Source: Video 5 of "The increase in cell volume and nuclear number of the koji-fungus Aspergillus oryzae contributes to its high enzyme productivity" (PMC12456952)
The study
The authors compare hyphae of different width and nuclear number in A. oryzae and other filamentous fungi, and examine growth, gene expression and enzyme secretion. A. oryzae is used in fermentation and secretes starch-degrading enzymes such as α-amylase.

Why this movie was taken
To follow amylase activity at the level of one hypha. Single hyphae grow in separate narrow channels of a microfluidic device with a fluorogenic amylase substrate (EnzChek Ultra kit); α-amylase hydrolyses it and releases a green fluorescent signal. Green therefore reports substrate hydrolysis in the channel, not a label on the fungus. The strain is not stated for this movie (probably RIB40, unsure). Two channels lie one above the other, one for a thick hypha and one for a thin hypha; by width in the last frame, the upper is the thick one. The upper panel appears to be transmitted light merged with green, the lower panel green alone, same field. The device is held at 30°C. The printed clock runs from 0 to 660 min; frame interval not stated. Scale bar 10 µm.

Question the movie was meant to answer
How does the fluorescence in each channel behave over time, and does it differ between the channels?

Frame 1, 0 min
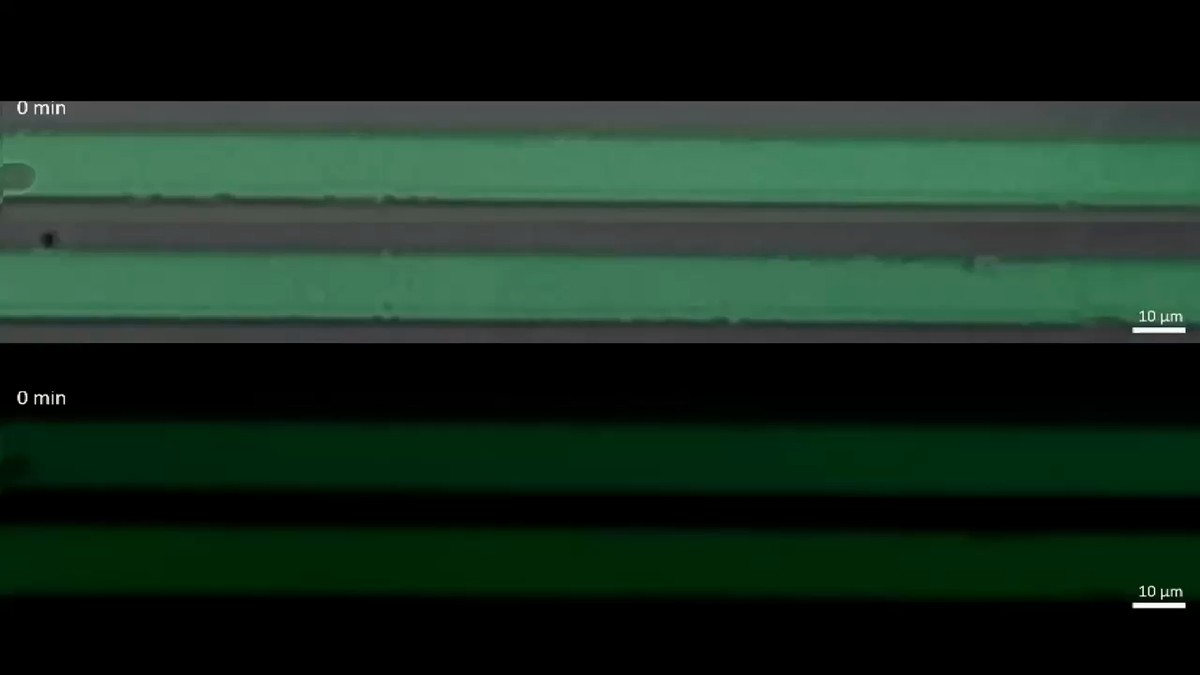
An Aspergillus oryzae hypha is a walled tube that extends only at its tip, where vesicles delivered along the cytoskeleton fuse with the membrane, adding wall material and, in filamentous fungi generally, releasing much of the secreted enzyme. One such enzyme is α-amylase, which cuts starch outside the cell into sugars the hypha can take up. Here the substrate is starch carrying quenched dye, so each cut frees fluorescence into the medium. The product can diffuse, so the signal records accumulated hydrolysis in a narrow channel rather than the position of the enzyme. Giving a thick and a thin hypha separate channels asks whether they differ in amylase output.

At this moment the experiment is close to baseline. One rounded hyphal tip, roughly 5 µm wide, is just entering the upper channel, and no hypha is visible in the lower one. The tip appears as a dark gap in the fluorescence-only view, as expected if the fluorescent material lies in the medium and is excluded from the cell. Both channels glow weakly and to a similar degree, with no halo around the tip. The empty channel is almost even, but the occupied one is dimmest near the tip and about a fifth brighter at its far end, the opposite of what local hydrolysis would give. This background is probably incompletely quenched substrate under slightly uneven lighting, perhaps with some product from hyphae outside the field; later rises should be judged against it at the same place.

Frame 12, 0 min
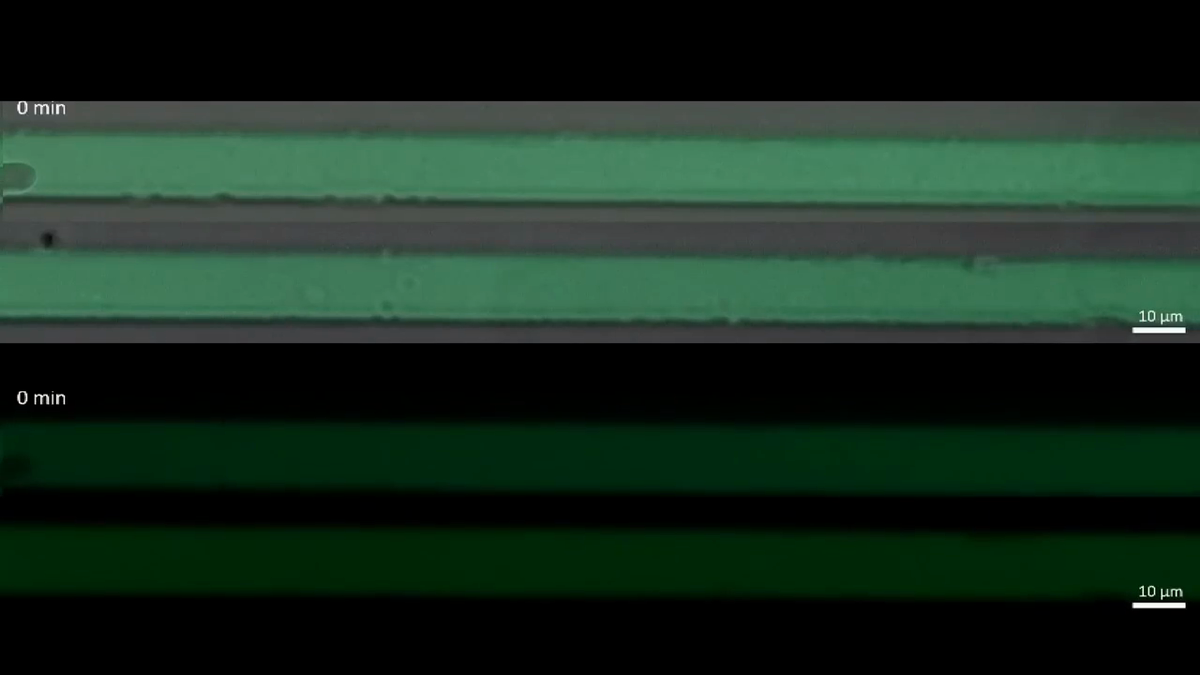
The hypha has not visibly advanced and neither channel has gained signal, which is expected because the printed clock still reads 0 min: these frames probably repeat one time point, so little or no biological time has passed. The tip sits at the same place at the entrance to its channel, still excluding the fluorescent medium, and the other channel still shows no hypha.

This stillness therefore says nothing about whether the tip is growing or secreting α-amylase. It does confirm the starting point: substrate fluorescence is low in both channels and does not peak at the tip. The slope along the occupied channel runs the other way, dimmest beside the tip, so it gives no sign of local hydrolysis outpacing diffusion.

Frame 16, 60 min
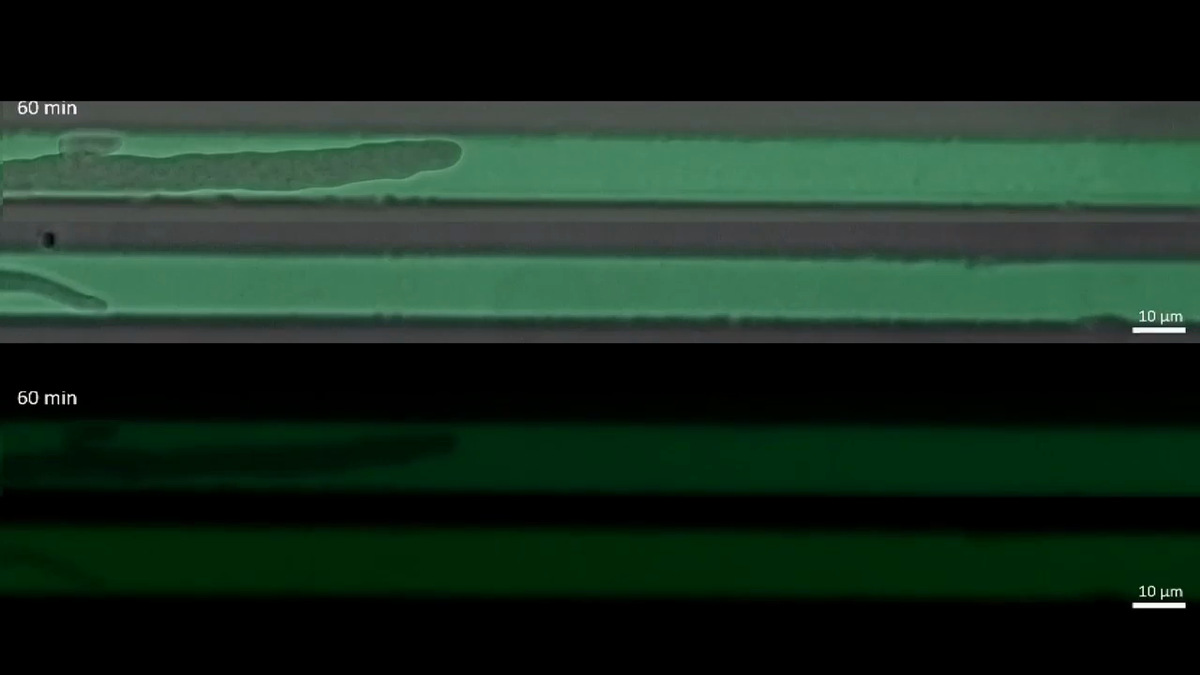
Both hyphae are now extending by tip growth, and the thick one is building far more cell. Its tip has advanced about 80 µm in 60 min, averaging roughly 1.3 µm/min, and the tube behind it reaches about 8 µm across with a granular cytoplasm. A thin hypha, about 3 µm wide, has entered the other channel and reached some 20 µm; its entry time is unknown, so their rates cannot be compared yet. Sustaining the thick tube needs a much larger supply of membrane and wall material, probably drawn from a long stretch of cytoplasm behind the tip. A short process beside the thick hypha may be a branch or a second hypha.

Growth has not yet brought detectable hydrolysis: substrate fluorescence stays near baseline in both channels, and both hyphae remain darker than the medium. Amylase may be only weakly induced, or its product too dilute to register; fast secretory growth alone does not show that much amylase is released.

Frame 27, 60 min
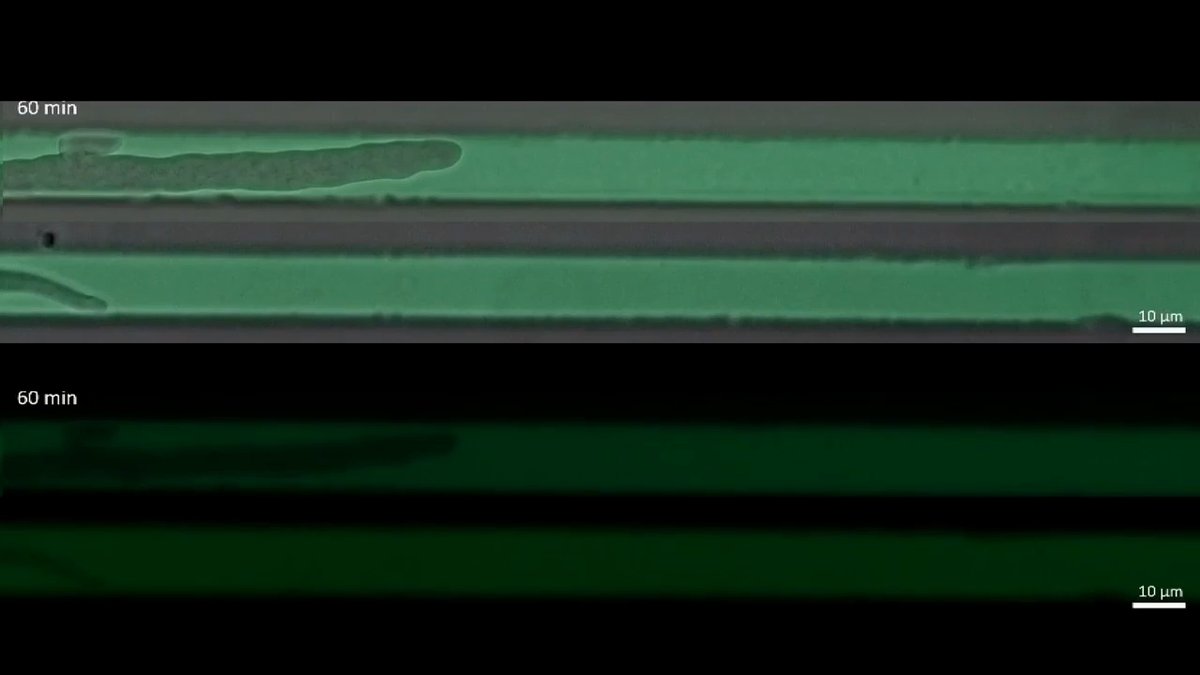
Neither hypha has visibly grown and neither channel has gained signal. The clock still reads 60 min, so this is almost certainly the same time point held on screen, and the stillness does not mean that growth or secretion has paused. Tip advance in this movie can therefore only be measured between clock readings, and the thick hypha's 1.3 µm/min is an hourly average that would hide any faster or slower phases.

The held view does confirm that both hyphae exclude the fluorescent medium, with no brighter rim at either tip or along the older walls. Freed dye is therefore not building up locally to a visible level. That fits little α-amylase output so far, but small fluorescent fragments would probably diffuse across such a narrow channel within seconds to minutes, so even active secretion might leave no halo. A rise along the whole channel would be the more telling sign.

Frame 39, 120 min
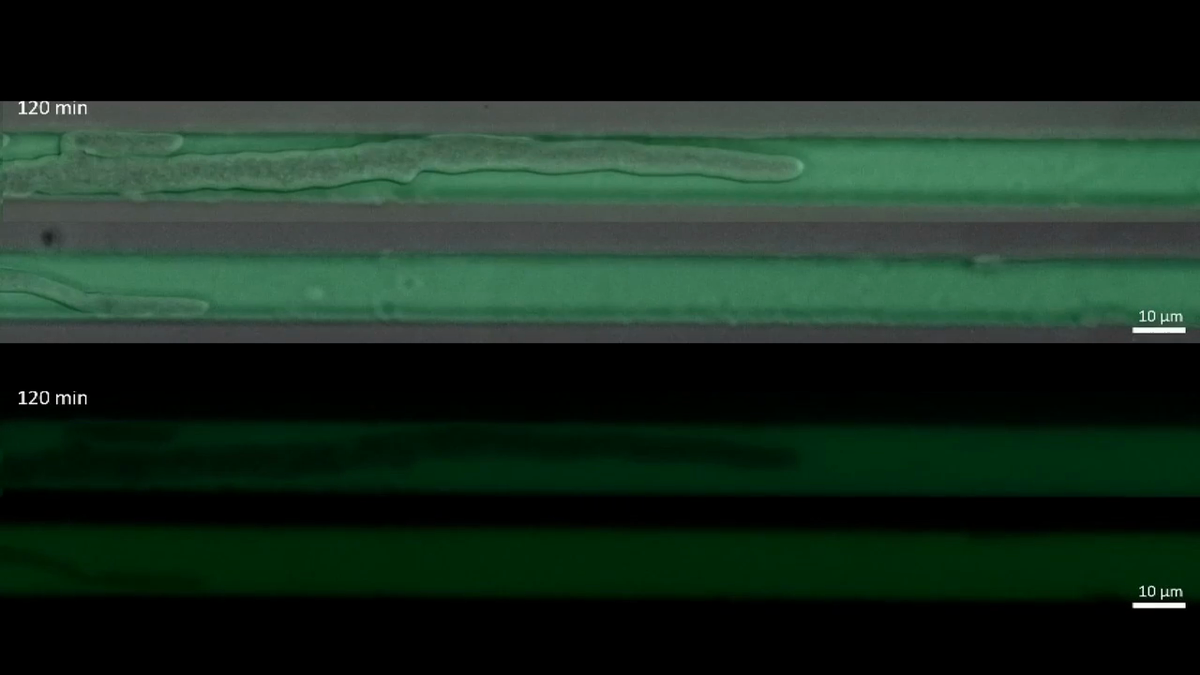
The thick hypha keeps outgrowing the thin one, and their rates can now be compared. Its tip added about 65 µm in 60 min, roughly 1.1 µm/min, while the thin tip added about 19 µm, or 0.3 µm/min. Because the new thick segment is also almost twice as wide, the thick hypha built very roughly ten times more cell volume. Its tip must therefore receive far more vesicles per minute, probably drawn from a larger body of nucleus-rich cytoplasm, though neither vesicles nor nuclei are visible here. The process beside it lengthened by about 11 µm and opens into the thick hypha through a broad base with no wall between them, so it is very probably a side branch sharing the same cytoplasm. The rim of another rounded tip has also appeared at the mouth of this channel. Both may add to whatever enzyme enters it.

Substrate fluorescence shows no rise in either channel. Beside the thick hypha it is even slightly lower than before the hypha arrived, while the stretch ahead of its tip is unchanged, which fits the cell body displacing fluorescent medium. Detectable hydrolysis therefore lags well behind growth, probably because α-amylase output is still low or its product is spreading out of the channel.

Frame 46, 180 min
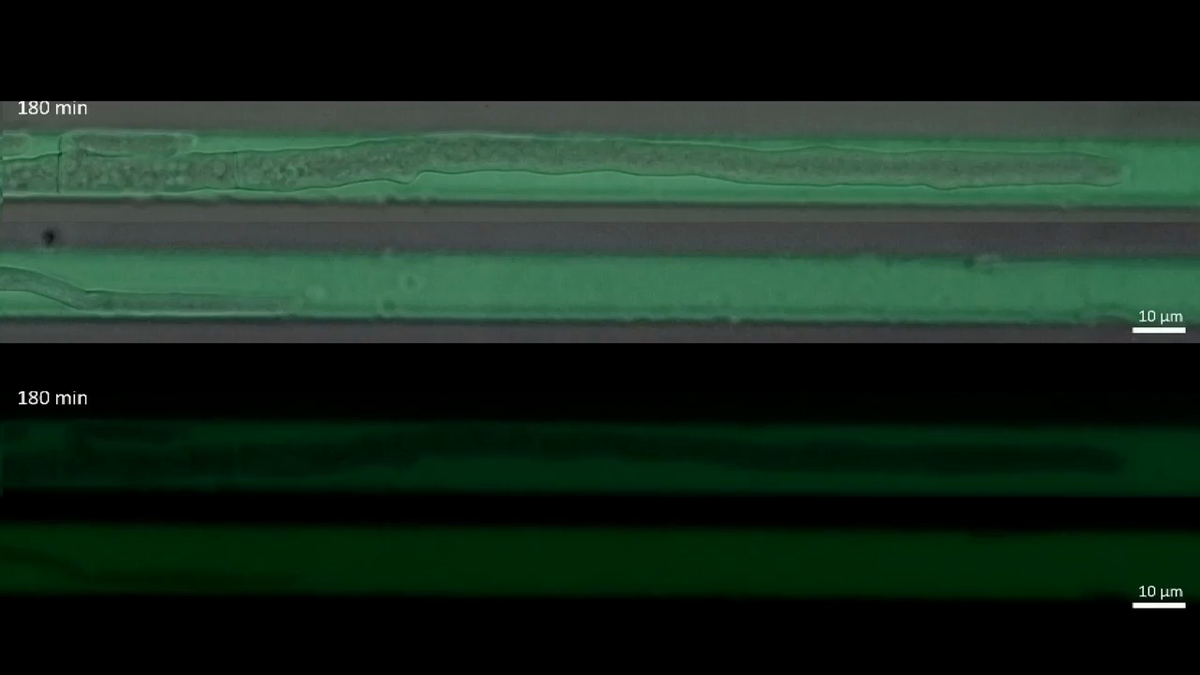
The thick hypha is still extending quickly, while its older part is maturing. Its tip added about 61 µm in 60 min, roughly 1.0 µm/min, against about 17 µm, or 0.3 µm/min, for the thin one. Vesicle supply to the thick tip has thus stayed high for three hours, with only a slight decline in rate. Farther back, its cytoplasm now looks coarser, with rounded bodies that are probably vacuoles, and two lines cross the tube, one just behind the base of the side branch and a fainter one about 34 µm ahead. Both are probably septa, so the hypha is dividing its older length some 170 µm behind the tip, although a focus shift may help to show them. In other filamentous ascomycetes, septa keep a central pore, so cytoplasm can still pass forward. The branch gained only about 2 µm, so its tip has nearly stalled, perhaps because the main tip takes most of the supply. The other rounded tip at the channel mouth has moved in by several micrometres.

Substrate fluorescence has not risen in either channel, even though the thick hypha now spans nearly the whole view. Beside it the medium reads slightly below its starting level, as expected where the hypha displaces fluid, so a small early rise could be hidden. Added hyphal length alone is not producing detectable hydrolysis; α-amylase induction may still be weak.

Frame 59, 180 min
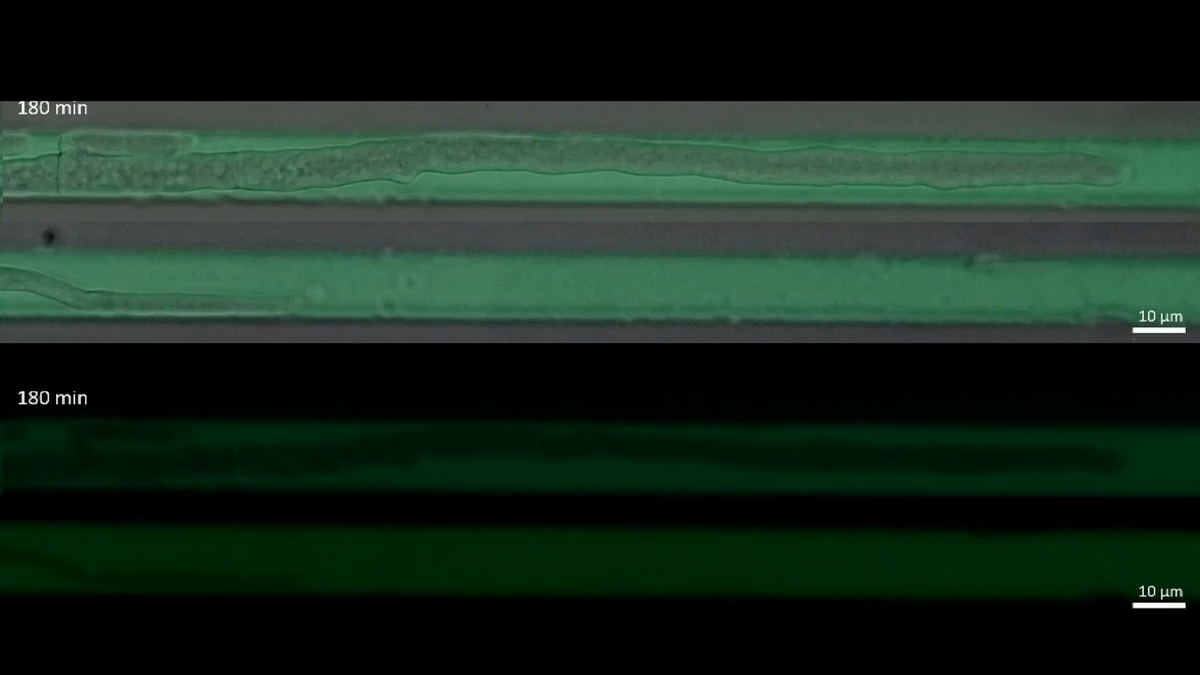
Neither hypha has visibly grown and substrate fluorescence is unchanged. The clock still reads 180 min, so this is again one time point held on screen and says nothing about a pause in growth or α-amylase secretion.

The held view does show how the thick hypha alters its own surroundings. At its widest it spans more than half of a channel about 12 µm across, leaving only a narrow layer of medium beside it, whereas the thin hypha leaves most of its channel open. Product released beside the thick hypha would therefore enter a smaller volume and could become concentrated sooner, while the cell body itself displaces fluorescent medium and lowers the signal over it. Any later difference between channels could thus partly reflect fluid volume as well as enzyme output. The thick tip is only about 14 µm from the edge of the view, so at its recent rate it would leave within roughly 15 min, ending direct measurement of its growth.

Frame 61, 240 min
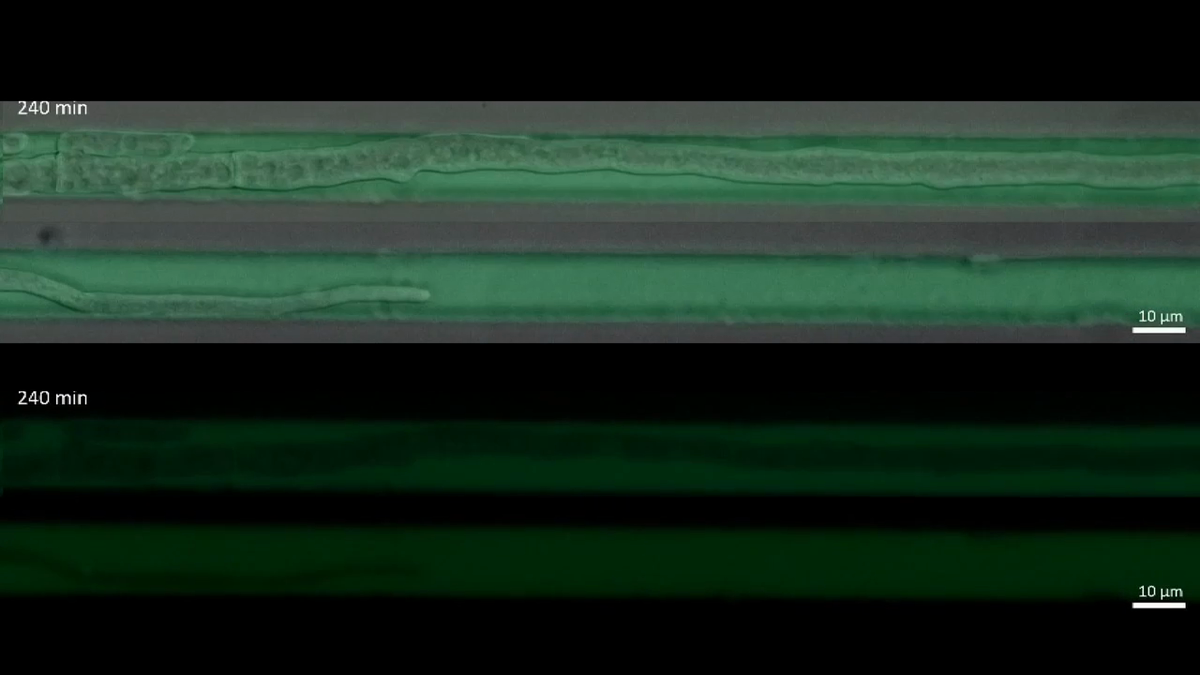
The thick hypha's older compartments are maturing while its growing end moves on. The two cross-lines of the last hour, about 33 µm apart, are still in place and the forward one is now plain, so it is probably a septum that has been completed or come into better focus. Rounded bodies, probably vacuoles, are plain behind it, while the cytoplasm farther forward stays finer, the usual gradient from ageing to growing hypha. Vacuoles probably fill old volume cheaply and leave cytoplasm to move forward. The side branch has not lengthened, so its growth has stopped for now, and the other rounded tip at the channel mouth has also stopped.

The thick tip has left the view, so its advance is at least 14 µm and its rate can no longer be measured. The thin tip gained about 24 µm, or 0.4 µm/min, slightly faster than before, perhaps as more cytoplasm comes to supply it.

Substrate fluorescence remains near baseline in both channels. Beside the thick hypha it is a few percent above its 180 min level but still no higher than at the start, so any α-amylase released is at the limit of what this assay shows.

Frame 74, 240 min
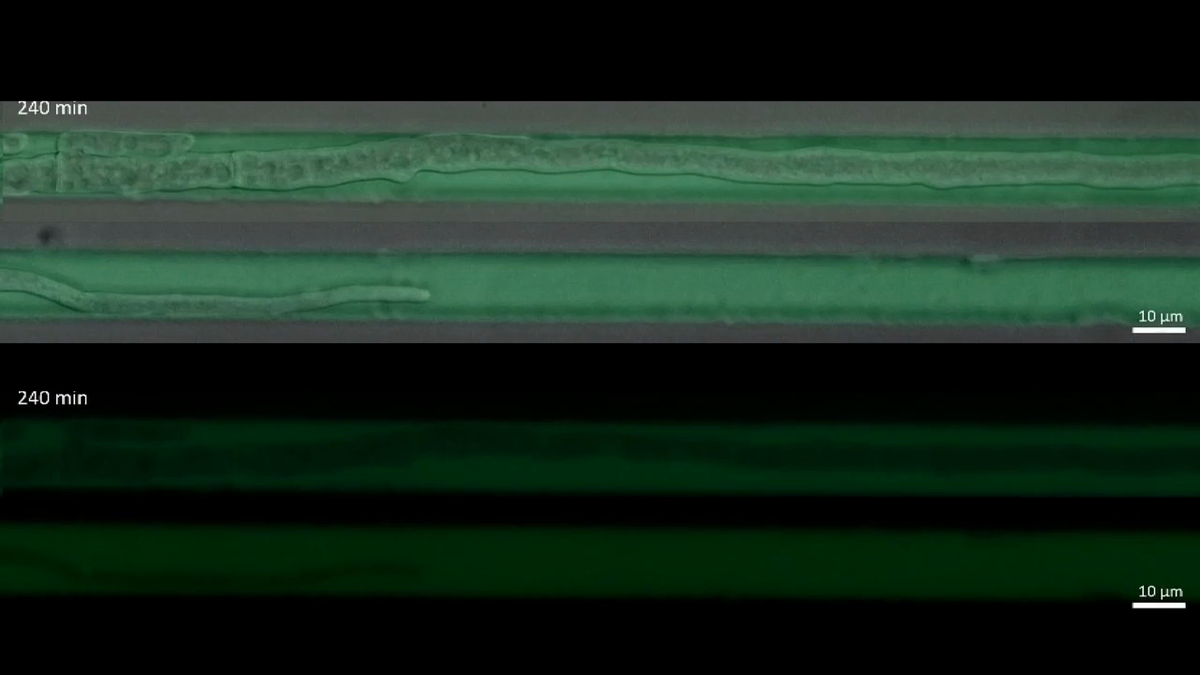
Neither hypha has visibly grown and substrate fluorescence is unchanged. With the clock still at 240 min, this is the same time point held on screen, so it says nothing about a pause in growth or α-amylase secretion.

The held view does support the reading that the side process beside the thick hypha has stopped growing. Its cytoplasm is coarse, with rounded bodies probably vacuoles, almost to its rounded end, whereas the thin hypha's advancing tip looks smooth. In other filamentous fungi, growing tips are packed with secretory vesicles and keep large vacuoles well behind, so this process has probably lost most of its vesicle supply. It may therefore add little newly secreted amylase to the channel, although resting compartments can sometimes secrete too.

The two channels are rendered slightly differently in the fluorescence view, so each should be judged against its own starting level.

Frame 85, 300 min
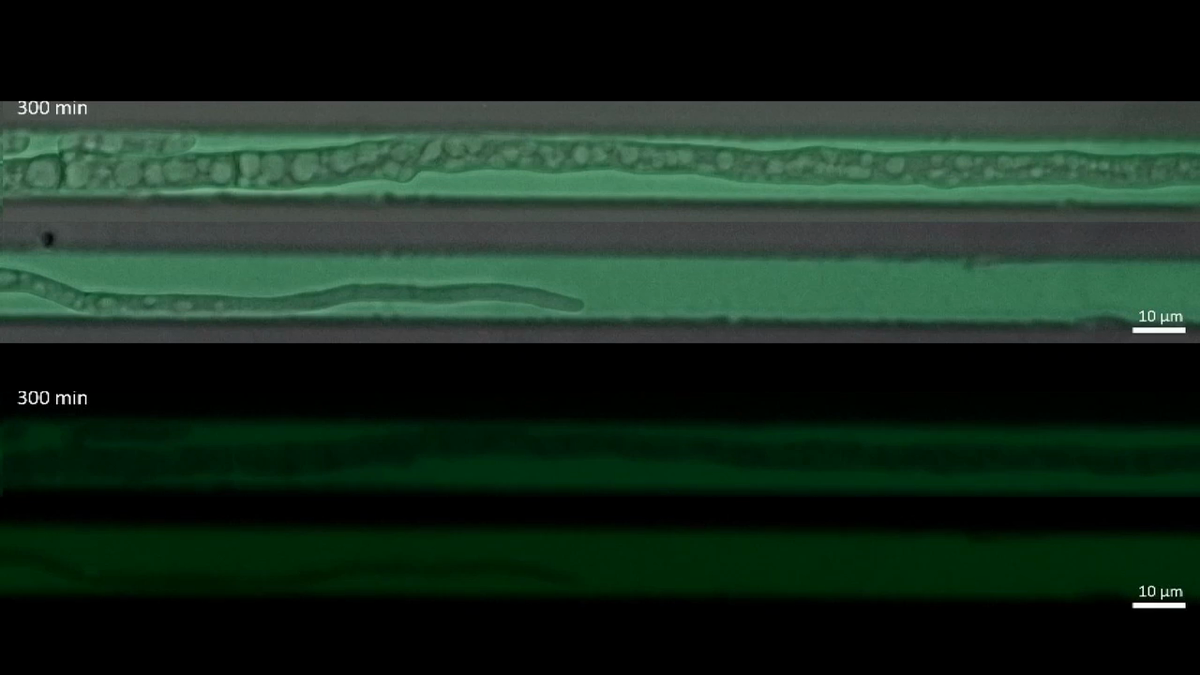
The thick hypha's visible length now looks like mature, vacuole-filled tube rather than growing-tip cytoplasm. Rounded bodies, almost certainly vacuoles, run along all of it, up to about 6 µm across near the channel entrance and smaller toward the out-of-view tip. Vacuoles probably enlarged as this stretch aged, but focus has also shifted, so the finer cytoplasm I described farther forward at 240 min may already have held some of them. Cytoplasm persists between them and could still carry material forward or secrete.

The thin hypha is speeding up: its tip gained about 30 µm in 60 min, or 0.5 µm/min, after 17 and then 24 µm in the two previous hours. It shows small vacuoles only in its older part, leaving roughly 60 µm of smooth cytoplasm behind the tip. A lengthening cytoplasmic supply zone probably feeds the faster growth.

Product has now begun to accumulate beside the thick hypha. Its medium is about 14% brighter on screen than at 180 min and has passed its starting level, although the hypha displaces much of the fluid. Beside the thin hypha the change is only about 2%, too small to separate from lighting. Hydrolysis by α-amylase from the thick hypha, its branch or cells outside the view is the likeliest cause, and it becomes measurable only after the thick tip has passed.

